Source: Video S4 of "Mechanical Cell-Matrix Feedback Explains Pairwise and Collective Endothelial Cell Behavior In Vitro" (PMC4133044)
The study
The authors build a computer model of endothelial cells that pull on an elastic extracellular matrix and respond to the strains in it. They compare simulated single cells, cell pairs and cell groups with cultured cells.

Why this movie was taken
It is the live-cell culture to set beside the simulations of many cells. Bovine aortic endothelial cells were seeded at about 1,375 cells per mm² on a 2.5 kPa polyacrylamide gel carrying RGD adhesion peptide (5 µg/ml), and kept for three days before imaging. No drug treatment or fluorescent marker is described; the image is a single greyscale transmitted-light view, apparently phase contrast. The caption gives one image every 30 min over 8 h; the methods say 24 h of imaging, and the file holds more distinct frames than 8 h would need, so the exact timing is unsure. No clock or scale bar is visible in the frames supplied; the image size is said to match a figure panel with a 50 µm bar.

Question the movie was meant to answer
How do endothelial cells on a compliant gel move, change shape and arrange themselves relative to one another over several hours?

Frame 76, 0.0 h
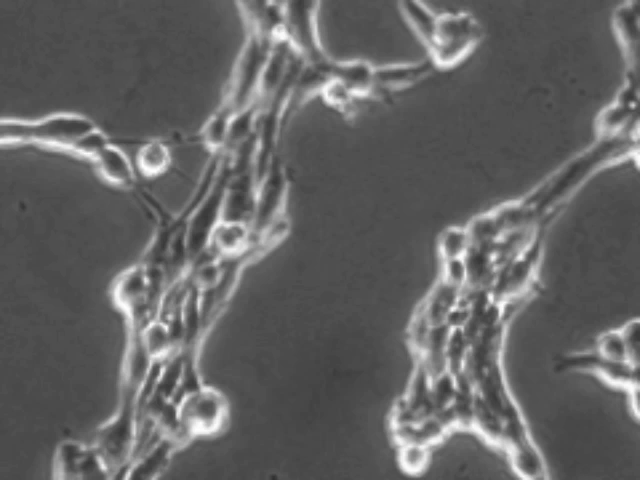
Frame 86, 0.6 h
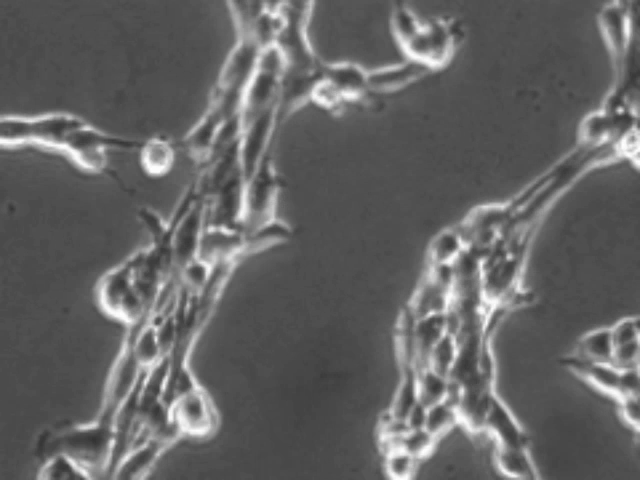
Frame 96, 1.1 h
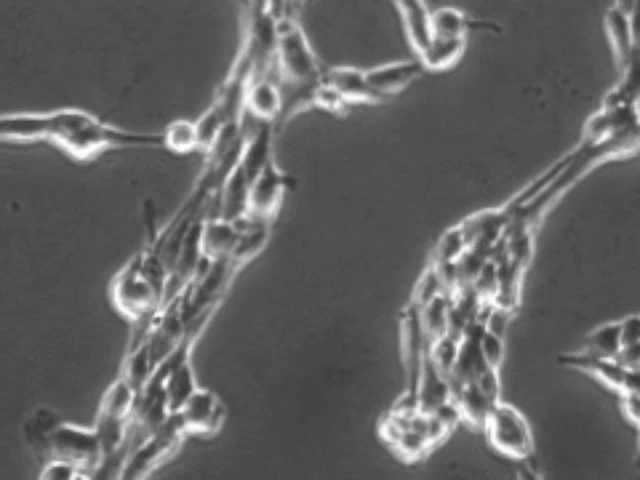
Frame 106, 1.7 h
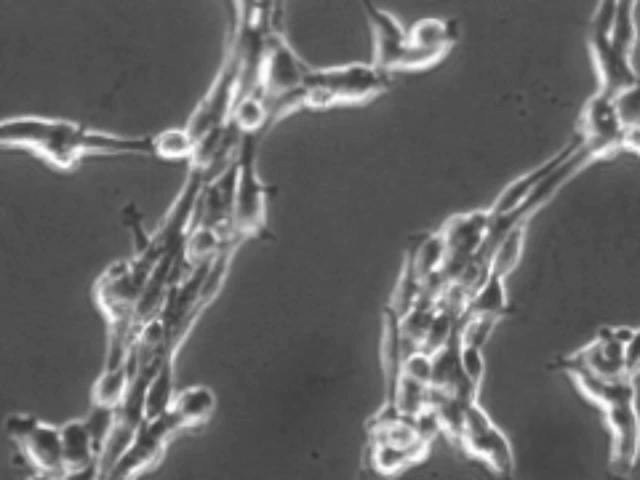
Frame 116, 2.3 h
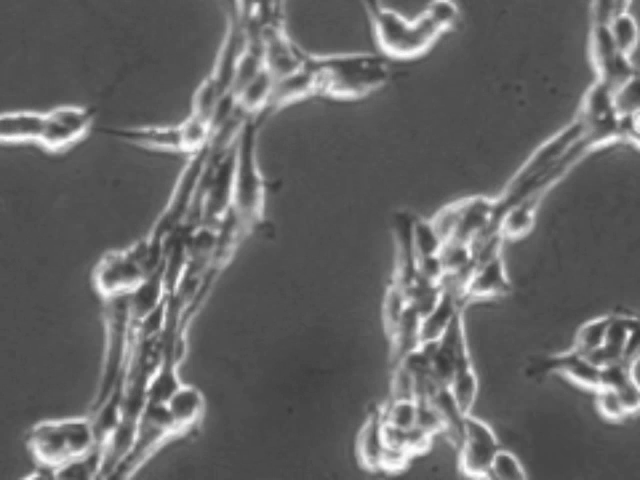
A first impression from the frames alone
The bridging arm grows from a margin site that had already protruded and retreated. The notes say the arm advanced without retreat from its first small foot. The same stretch of margin already carried a corner at 0.0 h. It carried a broader, dark-footed protrusion at 0.6-0.9 h, which was withdrawn by 1.1 h, and short spikes until 2.7 h. The successful foot then appears at nearly the same place relative to the lump on the opposite margin. So the 'never retreated' contrast with other protrusions holds only after about 2.3 h. Inference: this margin patch may be a lasting hot spot, set by a particular cell, adhesive residue, local gel strain or cord curvature. Success may then be a late attempt in a series rather than one guided advance.

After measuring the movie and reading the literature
Cell bridge started on its second visible try
In one time-lapse of blood-vessel cells on a soft gel, the arm that later bridged two cell cords arose within a cell width of an arm that had been pulled back half an hour earlier; this is one bridge, and nothing shows that the spot itself was special.

What could not be tested comes first. The cells carry no labels, the gel carries no beads, and no other movie shows real cells. Neither the cause of the repeated protrusion nor the identity of the cells can be settled, and the one shuffle test was not trustworthy.

Two cords of endothelial cells on a soft gel become joined by an arm from the left cord. The first reader proposed that the arm came from an edge site that had already protruded and withdrawn, possibly a lasting hot spot.

The movie holds only 15 separate images, 30 min apart. The stage moves by up to 28 px, but five specks track together to about 1 px over the period that matters.

After correction the observation holds, for one bridge. A blunt corner is present at 0 h. At 0.5 h a dark-footed arm reaches (311,226). At 1.0 h it is gone and the edge is some 30 px back. At 1.5 h a new foot appears at (299,229), and it is further out in every later image until it bridges at 6.0 h. Old and new tips are 4-7 um apart, less than a cell width. Steady growth thus starts at 1.5 h, not 2.3 h. One of the 'short spikes' is a separate foot 45 px up the edge, lost as the successful foot enlarges.

The hot-spot reading is not established. A match this close would occur by chance in about 12-21% of cases given two or three active sites, before allowing for choosing the site because it succeeded. By eye I counted six withdrawals at five sites: three recur nearby, one is borderline, two do not. Two of the three recurrences are at a pointed aggregate that bridged nothing by 7.0 h. Repeated probing from projecting corners is therefore common in this field and does not by itself predict a bridge.

I had suspected that the second attempt came from a neighbouring cell. A brightness-barrier measure joined the foot to the upper cell in 7 of 7 images, including the first attempt. That speaks against a change of cell, without proving it.

The source marks this corner with an arrow at 0 h in Fig 5D and then jumps to 4 h, so the figure omits the failed attempt; the passages read do not mention it. Its model already contains fluctuating pseudopods that sometimes stabilise. Zebrafish tip cells that extend and retract before a direct run are the nearest known case, and probing on soft gels is well known.

This is real but ordinary probing before a bridge. It corrects any claim that the site protruded once and never retreated.

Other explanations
1. A lasting hot spot in the gel or in adhesive residue. For: 4-7 um between attempts; 3 of 6 withdrawals in the field recur nearby. Against: one event at this site; with 2-3 protruding sites on a facing edge of about 316 px a match within 10-12 px arises by chance in 12-21% of cases, before allowing for the site having been picked because it succeeded; the recurring sites are pointed ends, where geometry alone would do; 2 of 6 did not recur. About 10%.
2. One cell making both attempts against a neighbour replacing the first. By eye, the dark core of the 0.5 h arm seems to run left to a lower cell while the later foot belongs to the upper spindle cell. The measurement went against that: in 7 of 7 images, including 0.5 h, the foot joins the upper cell core across a lower brightness barrier than the lower core (0.5 h: 101 against 122). The cores were picked automatically and halos affect the barrier, so it is not decisive. Different cells about 35%; undecided.
3. Drift or repeated frame. Excluded.
4. The arm was covered by the upper cell at 1.0 h instead of withdrawn. Not fully excluded, though the outer edge drew back to x about 278-280. About 10%.
5. Strain guidance from the opposite cord making the later attempt succeed. Not testable: no strain measured.

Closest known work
Nearest opened: PMC12702683, zebrafish brain tip cells extend and retract several protrusions, then move directly to the target vessel. Same: failed probing before a persistent connecting run. Differs: in vivo, various directions, chemokine dependent; no same-site test in the passages read. What is left as new: only one example of this order of events at one cord edge on a soft gel, with measured distances.
PMC8942371 (opened): local protrusion-retraction cycles as probing, single HT1080 cells on a 6.9 kPa gel. Differs: single tumour cells, finer scale.
PMC4167701 (opened): repeated lamellipodium cycles mature filopodial adhesions, fibroblasts on glass or soft polyacrylamide. Differs: about 30 s cycles of about 1 um (glass).
PMC6946139 (opened): endothelial sprouts grow and retract protrusions while deforming the matrix. Differs: 3D, seconds to minutes.
PMC4654812 and PMC6594931 (abstracts only): tip cell overtaking; relevant only if the cell changed.
PMC4133044 (opened): the source.

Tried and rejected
Whole-background correlation for registration: unreliable, replaced by specks. Automatic dark-foot detection missed the visible 0.5 h foot, so it cannot count negatives. Kymograph shuffle test for reappearance after a one-image gap: p = 0.14, 0.035 and 0.021 at three thresholds; set aside because detector dropouts count as recurrences and the strictest threshold misses the 0.5 h event. It neither supports nor refutes recurrence above chance, the second stated refutation. Different-cell reading: my visual impression was not supported by the brightness-barrier measure, 7 of 7 against, so I withdrew it as part of the best explanation. Withdrawals that did not recur: the upper spike on the facing edge (not seen back there by eye) and the spike on the outer left edge (later arm base roughly 30 px away). Borderline: the right cord's left-facing arm, gone at 4.0 h, foot again at 5.5 h about 20 px from the earlier tip.

